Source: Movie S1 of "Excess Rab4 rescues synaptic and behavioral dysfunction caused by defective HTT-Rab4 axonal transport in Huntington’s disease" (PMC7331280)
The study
The authors use Drosophila larvae, mouse brain extracts and human iPSC-derived neurons to ask which vesicles in axons carry huntingtin (HTT), the protein expanded in Huntington's disease, and how HTT relates to the transport of vesicles marked by the small GTPase Rab4.

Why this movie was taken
It is part of the two-colour imaging of pairs of tagged proteins in living axons. A female third-instar larva expressing both proteins in neurons (Appl-GAL4 driver) was dissected and imaged at once; the view is axons in segmental nerves, mid-region of the larva. Green is HTT25Q-eGFP (human HTT fragment, non-pathogenic 25-glutamine repeat); red is Rab4-mRFP; yellow is where the two overlap in the merged image. Both channels were recorded simultaneously through a beam splitter on a widefield fluorescence microscope: 150 frames, 500 ms exposure (the paper gives 75 s for its standard 150-frame movies). Single merged panel; no clock is printed, and the length of the white scale bar is not stated for this movie. Which end of the axons faces the cell bodies is not labelled.

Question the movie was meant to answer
How are the HTT and Rab4 signals distributed along the axons, and how does each behave over time relative to the other?

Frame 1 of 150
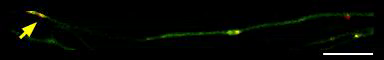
These are axons in a larval segmental nerve, the long cables that link neurons of the ventral ganglion with the body wall. Vesicles travel along their microtubules, carried outward by kinesin and back toward the cell bodies by dynein. Rab4 is a small GTPase on early and recycling endosomes, and in other work HTT acts as a scaffold that links vesicles to both motors. The movie tests whether HTT25Q and Rab4 share a vesicle. If they do, their signals should move, pause and turn together, which is stronger evidence than static overlap, because many vesicles fit within one diffraction-limited spot.

At the start, HTT25Q-eGFP fills the best-focused axon as a continuous, fairly even signal, probably a large cytosolic pool along with any vesicle-bound protein. Rab4-mRFP is much more restricted, as expected for a membrane-bound protein. The two coincide in an elongated cluster at the authors' arrow, in a bright local accumulation midway along the axon, and in a spot on a neighbouring axon. One spot beside the main axon is largely Rab4 alone, so the overlap is incomplete. The midway accumulation could be paused vesicles or a small varicosity; a single frame shows neither movement nor direction.

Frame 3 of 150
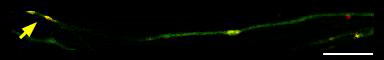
A motor has probably begun carrying one HTT-Rab4 carrier along the axon, while its neighbour stays behind. The elongated cluster at the arrow, which I treated as one structure, is at least two. In about one second, the part nearer the midway accumulation slides along the axon in two similar steps, opening a gap that holds only weak HTT25Q signal. Its Rab4 and HTT25Q signals travel together, as expected if HTT rides on the Rab4 membrane, although a small group of vesicles moving as one would look the same.

The steady, one-way advance suits motor-driven transport better than diffusion. Tissue drift is unlikely, because the part left behind, the midway accumulation, the Rab4-rich spot and the neighbouring axon's spot all hold their places. Without knowing where the cell bodies lie, we cannot say whether kinesin or dynein is pulling. The stationary overlaps may be paused vesicles, but they have not shown it yet.

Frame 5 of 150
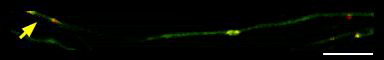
The HTT-Rab4 carrier keeps running the same way, toward the midway accumulation, and widens the gap to the cluster it left at the arrow. It takes two more similar steps in about a second with no pause or reversal, which strengthens the case for continuous motor pulling on microtubules over diffusion. Each step covers about 7% of the scale bar. If that bar were 10 µm, which is a guess, the speed would be near 1.4 µm/s, within the range of fast axonal transport.

Rab4-mRFP and HTT25Q-eGFP still advance together, but the balance shifts toward Rab4 as the HTT25Q signal weakens. HTT25Q might be leaving the membrane, or overlapping vesicles might be starting to separate. However, the axon drops out of focus here, and the two channels can dim unequally, so this is not yet evidence of dissociation.

The remaining clusters, including the Rab4-rich spot, stay put, so movement remains selective.

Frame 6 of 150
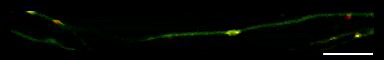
The motor keeps pulling the HTT-Rab4 carrier at nearly the same pace: in half a second it takes another step of about 7% of the scale bar toward the midway accumulation, still with no pause or reversal. A run this even suggests its motors remain engaged with the microtubule track, though the movie cannot show how many there are or which type.

HTT25Q-eGFP is still detectable on the moving carrier alongside the stronger Rab4-mRFP, so the weakening noted earlier has not progressed to visible separation. This fits HTT25Q staying on the Rab4 membrane, although a tight group of vesicles is still possible. The carrier's elongated shape does not settle it, since movement during the exposure would stretch a single vesicle too.

The HTT-Rab4 cluster left behind and the other bright spots hold their places. With the authors' arrow gone, the neighbouring axon shows continuous HTT25Q signal where the arrow had covered it, consistent with a cytosolic pool.

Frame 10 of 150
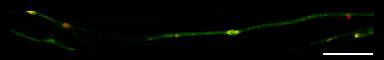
The HTT-Rab4 carrier's run breaks its even pace: it nearly stalls, then speeds up again in the same direction. Its advance falls from about 7% of the scale bar per frame to roughly 2–4% for about a second, then recovers to about 5% and finally about 10%, so the motors are less steadily engaged than I suggested. They may have partly detached, met an obstacle on the microtubule, or briefly been opposed by motors of the other polarity; the movie cannot separate these.

Rab4-mRFP and HTT25Q-eGFP slow and speed up together, stronger support for a shared carrier than the earlier steady run. Their balance flickers, but HTT25Q remains detectable, so shedding is not evident.

In the main axon, a faint mixed spot appears to shift toward the midway accumulation, then holds still for about a second, probably a second, dimmer carrier pausing. The bright stationary clusters and the Rab4-rich spot remain in place.

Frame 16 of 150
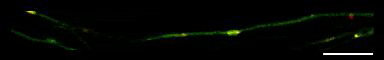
The motors keep the lead HTT-Rab4 carrier moving toward the midway accumulation, but in an uneven run: about 9% of the scale bar in the first step, roughly 5% in the next two, a burst of 10%, then 6% and 4%. It never reverses. As it dims, its Rab4-mRFP falls more than its HTT25Q-eGFP, so the two end nearly balanced. This weakens the idea that HTT25Q is being shed. The fading itself is probably the axon leaving focus here rather than vesicle loss.

The second, dimmer mixed carrier ends its pause and creeps the same way, about 14% of the bar over three seconds. Both its signals move together, so co-transport is no longer a single case. Its slower pace suggests weaker motor engagement or opposing pull.

The Rab4-rich spot, stationary until now, shifts about 5% along its axon in the last two frames with little HTT25Q, possibly a Rab4 carrier starting without detectable HTT. The bright clusters stay put.

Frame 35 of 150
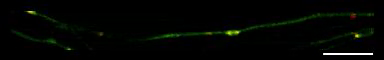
Each carrier seems to be paced by its own motors or local track, because over these 9.5 seconds the two HTT-Rab4 carriers in the main axon change speed in opposite ways. The lead carrier covers about 25% of the scale bar in the first 4.5 seconds, then only about 6% in the next 5, with a brief slip back of about 5%. The second, dimmer carrier creeps at first, then fades but stays traceable in both signals as it runs about 30% of the bar in three seconds. It slows again half a bar from its start, short of the midway accumulation. A general loss of ATP or health would have slowed both; local obstacles, motor detachment or opposing motors fit better. Rab4-mRFP and HTT25Q-eGFP still coincide on both.

In the neighbouring axon, a dim mixed cluster separates into two about 10-11 seconds into the movie. One part runs about a quarter of a bar toward that axon's stationary bright spot and fades near it; the other drifts about 15% the opposite way and stops. HTT-Rab4 material can therefore leave one site in both directions, which implies motors of opposite polarity if this is a single axon.

The Rab4-rich spot finishes its shift of about 7% and stays at the new place, while the neighbouring bright spot makes no matching move, so this is a real displacement rather than tissue movement.

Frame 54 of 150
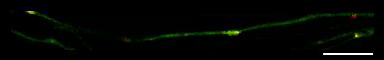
A third HTT-Rab4 carrier now runs the opposite way along the main axon, so traffic here is two-way. For the last 1.5 seconds a dim spot carrying both signals moves away from the midway accumulation, covering about 40% of the scale bar, the fastest run so far. It becomes distinct just behind the second carrier, so it either passed it or split from it. Mature Drosophila axons hold microtubules of one orientation, plus ends away from the cell body (PMC4739764). Opposite runs in one axon therefore imply kinesin on one carrier and dynein on the other, unless two axons overlap here.

The other two carriers still head toward the accumulation in short bursts separated by pauses. The lead carrier barely moves for three seconds, then covers about half a bar over 6.5 seconds, half of that in one 1.5-second burst. The second carrier stalls for about five seconds, jumps roughly 13% of the bar, and is nearly still during the lead carrier's burst. This alternation again points to local control of each carrier.

Rab4-mRFP and HTT25Q-eGFP pause and restart together on the second carrier. The lead carrier is dim in a poorly focused stretch, so HTT25Q loss is not established.

The second carrier reaches the edge of the accumulation; whether it will stop, fuse or pass is unresolved. The left-behind cluster and the Rab4-rich spot stay put.

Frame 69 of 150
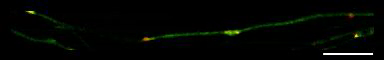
Two HTT-Rab4 carriers travelling in opposite directions meet in the main axon. The opposite-moving carrier nearly pauses for about two and a half seconds, then runs half a scale bar in 3.5 seconds toward the lead carrier and merges with its leading side about one second before the end. Both signals stay with it all the way, a third case of co-transport. Whether the two fuse or merely overlap while passing cannot be resolved.

The lead carrier covers about 15% of the bar in the first 1.5 seconds, roughly 23% over the next five, then almost nothing in the final second. It was already slowing before contact, so the meeting alone does not explain its pause; an obstacle, detachment or opposing motors remain possible. HTT25Q-eGFP brightens with Rab4-mRFP as it enters better-focused axon, though Rab4 still dominates.

The second carrier does not simply dock. It backs away from the accumulation by about 15% of the bar over two seconds, then returns and overlaps its edge. This is the first clear reversal of a single carrier, and suggests it can engage motors of both polarities, as HTT's proposed scaffold role would allow.

The Rab4-rich spot edges about 4% toward the accumulation while the neighbouring axon's spot holds. The cluster left behind stays put.

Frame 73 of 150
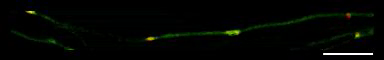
The motors restart the lead HTT-Rab4 carrier after its brief pause: it is nearly still for the first second, then advances about 6% of the scale bar toward the midway accumulation in the next. This looks like another interrupted run rather than permanent capture. Rab4-mRFP and HTT25Q-eGFP wait and restart together and end almost balanced. Better focus and the axon's own HTT25Q could account for that shift, and so could HTT25Q brought by the carrier that has just merged with it.

The Rab4-rich spot moves another 5% or so toward the accumulation from its other side, mostly within half a second, then stops. That returns it to where it stood before its shift at about 7 seconds. The neighbouring axon's spot shifts only slightly, the opposite way, so tissue movement explains this poorly. A vesicle hopping between two nearby attachment sites, or a short motor-driven trip out and back, would fit.

The second carrier waits at the edge of the accumulation for about 1.5 seconds and then begins to edge in, so its arrival now looks more like entry than a chance overlap.

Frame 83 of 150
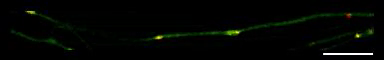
The second HTT-Rab4 carrier enters the midway accumulation. In the first two seconds it slides about 14% of the scale bar from the edge to the middle and can no longer be told apart. The accumulation's Rab4-mRFP rises by about 15% as it arrives, HTT25Q-eGFP by less, and most of the Rab4 rise is gone by the end. The accumulation thus admits arriving vesicles rather than blocking them, but fusion, parking and onward passage look alike here.

The motors keep the lead carrier creeping toward the accumulation instead of letting it pause again. It covers about 10% of the bar over four seconds, roughly a sixth of its pace in the first run, then about 6-7% in the final second. Weak or intermittent motor pull, a crowded track or partly opposing motors explain this one-way advance better than free diffusion. Rab4-mRFP and HTT25Q-eGFP creep and speed up together, which again supports a shared carrier. The small shift toward HTT25Q at the end is probably the HTT25Q-rich axon it is entering.

The Rab4-rich spot holds still for all five seconds at its original place, so its recent movement was a completed short hop, not the start of a sustained run. The left-behind cluster stays put.

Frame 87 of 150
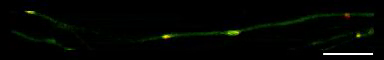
The motors are pulling the lead HTT-Rab4 carrier more effectively than during its recent creep. It takes two steps of about 5-6% of the scale bar, holds still for half a second, then advances about 5% more toward the midway accumulation. Averaged over two seconds, that is roughly half the pace of its first run and about three times the recent creep, so the slowdown was not lasting capture or motor loss. Brief motor detachment or a small obstacle on the track could cause the short stall.

Rab4-mRFP and HTT25Q-eGFP move, stop and restart together, again as expected for a shared carrier. The balance leans toward HTT25Q, then back toward Rab4, though the carrier is still in HTT25Q-rich axon. My explanation that entering this stretch caused the earlier shift is therefore weakened; fluctuating signal or focus is likelier than protein exchange.

The Rab4-rich spot and bright clusters stay essentially put, and no carrier clearly leaves the accumulation.

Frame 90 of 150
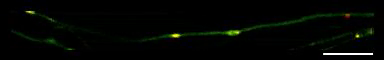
The motors have brought the lead HTT-Rab4 carrier back almost to the pace of its first run. In 1.5 seconds it covers about 20% of the scale bar toward the midway accumulation, in three steps of roughly 6-7% with no pause or reversal. Recovery this full, more than 40 seconds into the movie, argues that its earlier creeping did not come from permanent motor loss, a failing ATP supply or imaging damage. A passing obstacle on the microtubule, or temporarily weak or opposed motors, fits better.

Rab4-mRFP and HTT25Q-eGFP stay overlapped at every step and end nearly balanced. The carrier remains compact at this speed, so if it is a group of vesicles, they are moving as a tightly linked unit.

It is still about one scale bar from the accumulation, so whether it will stop there or pass is untested. In the last two frames a faint mixed spot appears about half a bar from the left-behind cluster and steps about 11% of the bar toward it, the opposite way, too brief to read yet. The bright clusters and the Rab4-rich spot hold their places.

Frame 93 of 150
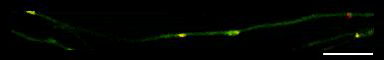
The motors keep the lead HTT-Rab4 carrier running toward the midway accumulation, but more slowly. It takes three nearly equal steps of about 4% of the scale bar in 1.5 seconds, against 6-7% just before. A slowdown this even, with no pause or reversal, suggests steady pulling against more drag or partial opposition, rather than repeated detachment. Whether crowding nearer the accumulation contributes is a guess, since the carrier is still about one bar away. Rab4-mRFP and HTT25Q-eGFP remain overlapped throughout, again fitting a shared carrier.

The faint mixed spot beyond the left-behind cluster runs the opposite way, almost 40% of the bar in 1.5 seconds, and reaches that cluster's near end. It dims sharply for one frame but keeps to one straight, even track, so it is probably a second HTT-Rab4 carrier moving against the lead carrier in this axon. It could be the earlier opposite-moving carrier, carried on past the lead one, but the poorly focused stretch between hides any link. The parked cluster may be where such carriers stop.

The Rab4-rich spot drifts about 3% away from the accumulation, too little to call another hop.

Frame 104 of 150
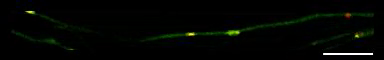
The lead HTT-Rab4 carrier loses its even pull and drops back to a slow, uneven advance, covering about 19% of the scale bar in 5.5 seconds, or roughly a quarter of its first-run pace. It creeps, steps forward about 6% in a second, appears to slip back 2-3%, then speeds up gradually. The midway accumulation barely moves meanwhile, so tissue drift does not explain the slip. It could mean a brief win for opposing motors or recoil after partial detachment, though it is close to the tracking limit and the carrier's shape was changing. My earlier reading of steady pulling against drag therefore fits only that short stretch.

Rab4-mRFP and HTT25Q-eGFP stay overlapped through the slip and recovery, again favouring a shared carrier.

In the neighbouring axon, Rab4-weighted signal appears beside the stationary spot and persists, flickering, perhaps a second vesicle or a focus change. The Rab4-rich spot only jitters. The opposite-moving spot does not reappear after reaching the left-behind cluster, so it has probably stopped there or left focus.

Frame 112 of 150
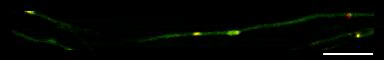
The lead HTT-Rab4 carrier gives one brief pull and then settles into its longest near-pause since the middle of the movie. It steps about 6% of the scale bar toward the midway accumulation in the first half second, then gains only about 4% over the next three seconds and perhaps 2% at the end. The speeding up I saw just before was therefore a short burst, not a return to sustained running. Motors that engage briefly and then lose grip, or meet opposition, would produce this. Crowding near the accumulation is less convincing, since the carrier is still more than half a bar short of it.

Rab4-mRFP and HTT25Q-eGFP remain overlapped and well balanced through burst and pause, with no sign of separation.

In the neighbouring axon, the Rab4-weighted signal beside the stationary spot begins to fade. In the last two seconds a dim mixed spot stands on the other side, about 15% of the bar away. A vesicle passing the stationary spot would give this sequence, but so would two unrelated ones, and the signal is faint. The other clusters hold their places, and the Rab4-rich spot only jitters.

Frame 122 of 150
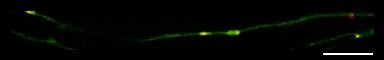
The motors restart the lead HTT-Rab4 carrier after its near-pause. It first holds or slips back about 2-3% of the scale bar over 1.5 seconds, too little to call a reversal. It then advances about 16% over 3.5 seconds toward the midway accumulation, stopping for half a second partway. That is roughly a third of its first-run pace, again in short pulls, so the long pause was not capture. The accumulation stays put, which rules out tissue drift.

Rab4-mRFP and HTT25Q-eGFP wait, stop and restart together and remain balanced, as expected for a shared carrier.

The Rab4-rich spot moves about 7% away from the accumulation, mostly within three seconds, while the neighbouring axon's spot only jitters. It ends at the same place it occupied from about 8 to 33 seconds, so it has now gone out, back and out again between two nearby positions. A vesicle that re-attaches at two sites, or one under weak, alternating motor pull, would do this better than a freely drifting one.

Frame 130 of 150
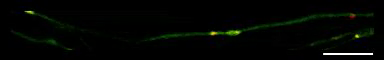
The motors move the lead HTT-Rab4 carrier in two pulls separated by clear stops. It holds at first, advances about 6% of the scale bar in a second, nearly stops for about another second, jumps roughly 9% in the next, then gains only about 3%. The average is about a third of its first-run pace. Pulls this quick between stops suggest that motor engagement is interrupted, rather than that drag slows the carrier evenly. Because the accumulation stays put and is still more than a third of a bar away, arrival remains untested.

Rab4-mRFP and HTT25Q-eGFP stop and jump together. After the second jump the balance tips toward Rab4, especially on the leading side, but it partly recovers within half a second, so neither HTT25Q loss nor separating vesicles is shown.

In the neighbouring axon, a dim mixed spot probably leaves the region beside the stationary spot and runs about a quarter of a bar in two seconds, opposite to the lead carrier, then stops and brightens. It stops where that axon's earlier cluster sat before it split, which hints at a preferred stopping place along the axon.

The Rab4-rich spot holds its new place, and the left-behind cluster stays put.

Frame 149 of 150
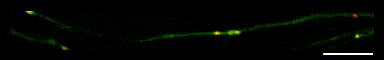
The lead HTT-Rab4 carrier ends with its motors barely advancing it. It creeps about 10% of the scale bar toward the midway accumulation over 6.5 seconds, then slips back 2-3% and holds for the last three. The slip is near the flicker level, and the carrier stays short of the accumulation, so arrival and fusion remain untested. Rab4-mRFP and HTT25Q-eGFP stay overlapped and nearly balanced, so over the movie the earlier shifts never became separation.

In another axon, level with the left-behind cluster, a mixed HTT25Q-Rab4 spot moves in from the edge of view, about 9% of the bar opposite to the lead carrier over the last six seconds. A similar spot came to this edge between about 8 and 21 seconds and then left again. This direction need not mean a different motor, because Drosophila segmental nerves bundle motor and sensory axons (PMC12121464), whose microtubules run in opposite directions relative to each other. The mixed spot that stopped in the neighbouring axon stays parked.

The Rab4-rich spot creeps about 4-5% farther from the accumulation while the neighbouring axon's bright spot holds, taking it slightly past its two earlier positions. Slow transport becomes more plausible, though a loose tether still fits.

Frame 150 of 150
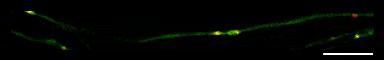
The axons do not visibly change in this last half second. The lead HTT-Rab4 carrier stays paused about a third of a scale bar short of the midway accumulation, with Rab4-mRFP and HTT25Q-eGFP still overlapped. The left-behind cluster, the Rab4-rich spot and the neighbouring axon's spot also hold their places, and the small shape changes are no larger than flicker.

The movie therefore ends with a carrier whose motors stalled and restarted repeatedly while its two signals stayed together. That supports HTT25Q riding on some Rab4 vesicles, though a tightly linked vesicle group remains possible. The association is not exclusive: HTT25Q also fills the axons, probably as a cytosolic pool, and the Rab4-rich spot carries little detectable HTT25Q. The overlap alone cannot show whether HTT recruits the motors, nor which motor pulls.

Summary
In these larval axons, motors move Rab4 vesicles along microtubules in both directions while HTT25Q also fills the axon, probably as a cytosolic pool. At 0-1 s, one HTT-Rab4 carrier separates from a cluster that then stays parked throughout. It runs toward the midway accumulation, covering almost a scale bar by 7.5 s, and nearly pauses at 12-20 s. It then continues in bursts and stalls, including recovery to almost its first pace at 43-44.5 s. Overall it covers about 3.6 bars with no sustained reversal, ending paused a third of a bar short of the accumulation. A dimmer mixed carrier reaches the accumulation's edge by 26.5 s, backs away about 15% of a bar, returns, and enters the accumulation at 36-38 s. Meanwhile a third mixed carrier runs the opposite way in the same axon, about one bar between 25 and 33 s, and merges with the front of the lead carrier. Another, probably a carrier, runs half a bar the same way at 44-46 s into the parked cluster. Neighbouring axons also show mixed spots splitting and moving both ways. Interrupted motor engagement or local obstacles explain the bursts better than failing ATP, because the carriers pause at different times and the lead carrier recovers.

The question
The movie answers partly. Distribution is clear: HTT25Q is continuous along the axons, whereas Rab4 is restricted to spots, most of which also contain HTT25Q (frame 1). The Rab4-rich spot with little HTT25Q shows that overlap is incomplete. Over time, both signals on the lead carrier move, stop and restart together (frames 1, 16, 83, 104, 150). So do those of the second carrier (frames 10-77) and of the opposite-moving one (frames 51-66). Co-transport is therefore well supported in both directions, although a tightly linked vesicle group could look the same. In the study's companion movie of Rab4 with APP, the two signals mostly follow separate tracks, so separate movement would be visible if present. Focus and the axon's own HTT25Q obscure exchange. The movie cannot show which motor pulls or whether HTT recruits it.

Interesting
First, HTT-Rab4 carriers move both ways in one axon and two meet head-on (frames 51-67). In other work, Rab4 vesicles move both ways in larval segmental nerves (PMC13070254), and mature Drosophila axons have uniformly oriented microtubules (PMC4739764). HTT would then ride with both kinesin- and dynein-driven vesicles, assuming no second axon overlaps here. I am confident of the opposite run, not of what happens at contact. Labelling the two carriers differently by photoconversion would show whether they fuse or pass.

Second, the second carrier backs away from the accumulation before entering it, and the accumulation's Rab4 rises, then declines (frames 57-83). The accumulation may be a sorting or fusion site, or simply a crowded varicosity. The reversal and entry are measurable, but what the accumulation does is a guess resting on one dim carrier. Photoactivating Rab4 on arriving vesicles would show whether they mix, stay or leave.

Third, the HTT-poor Rab4 spot shifts about 7% of a bar at 7-8 s, returns at about 35 s, and goes out again at 57-60 s to nearly the same place, then creeps a little farther, while the neighbouring axon's spot holds. Vesicles with little HTT may be weakly driven, loosely tethered, or hopping between sites. I am fairly sure it moved, but unsure why. Comparing the motility of HTT-rich and HTT-poor Rab4 vesicles, with and without HTT knockdown, would test this.

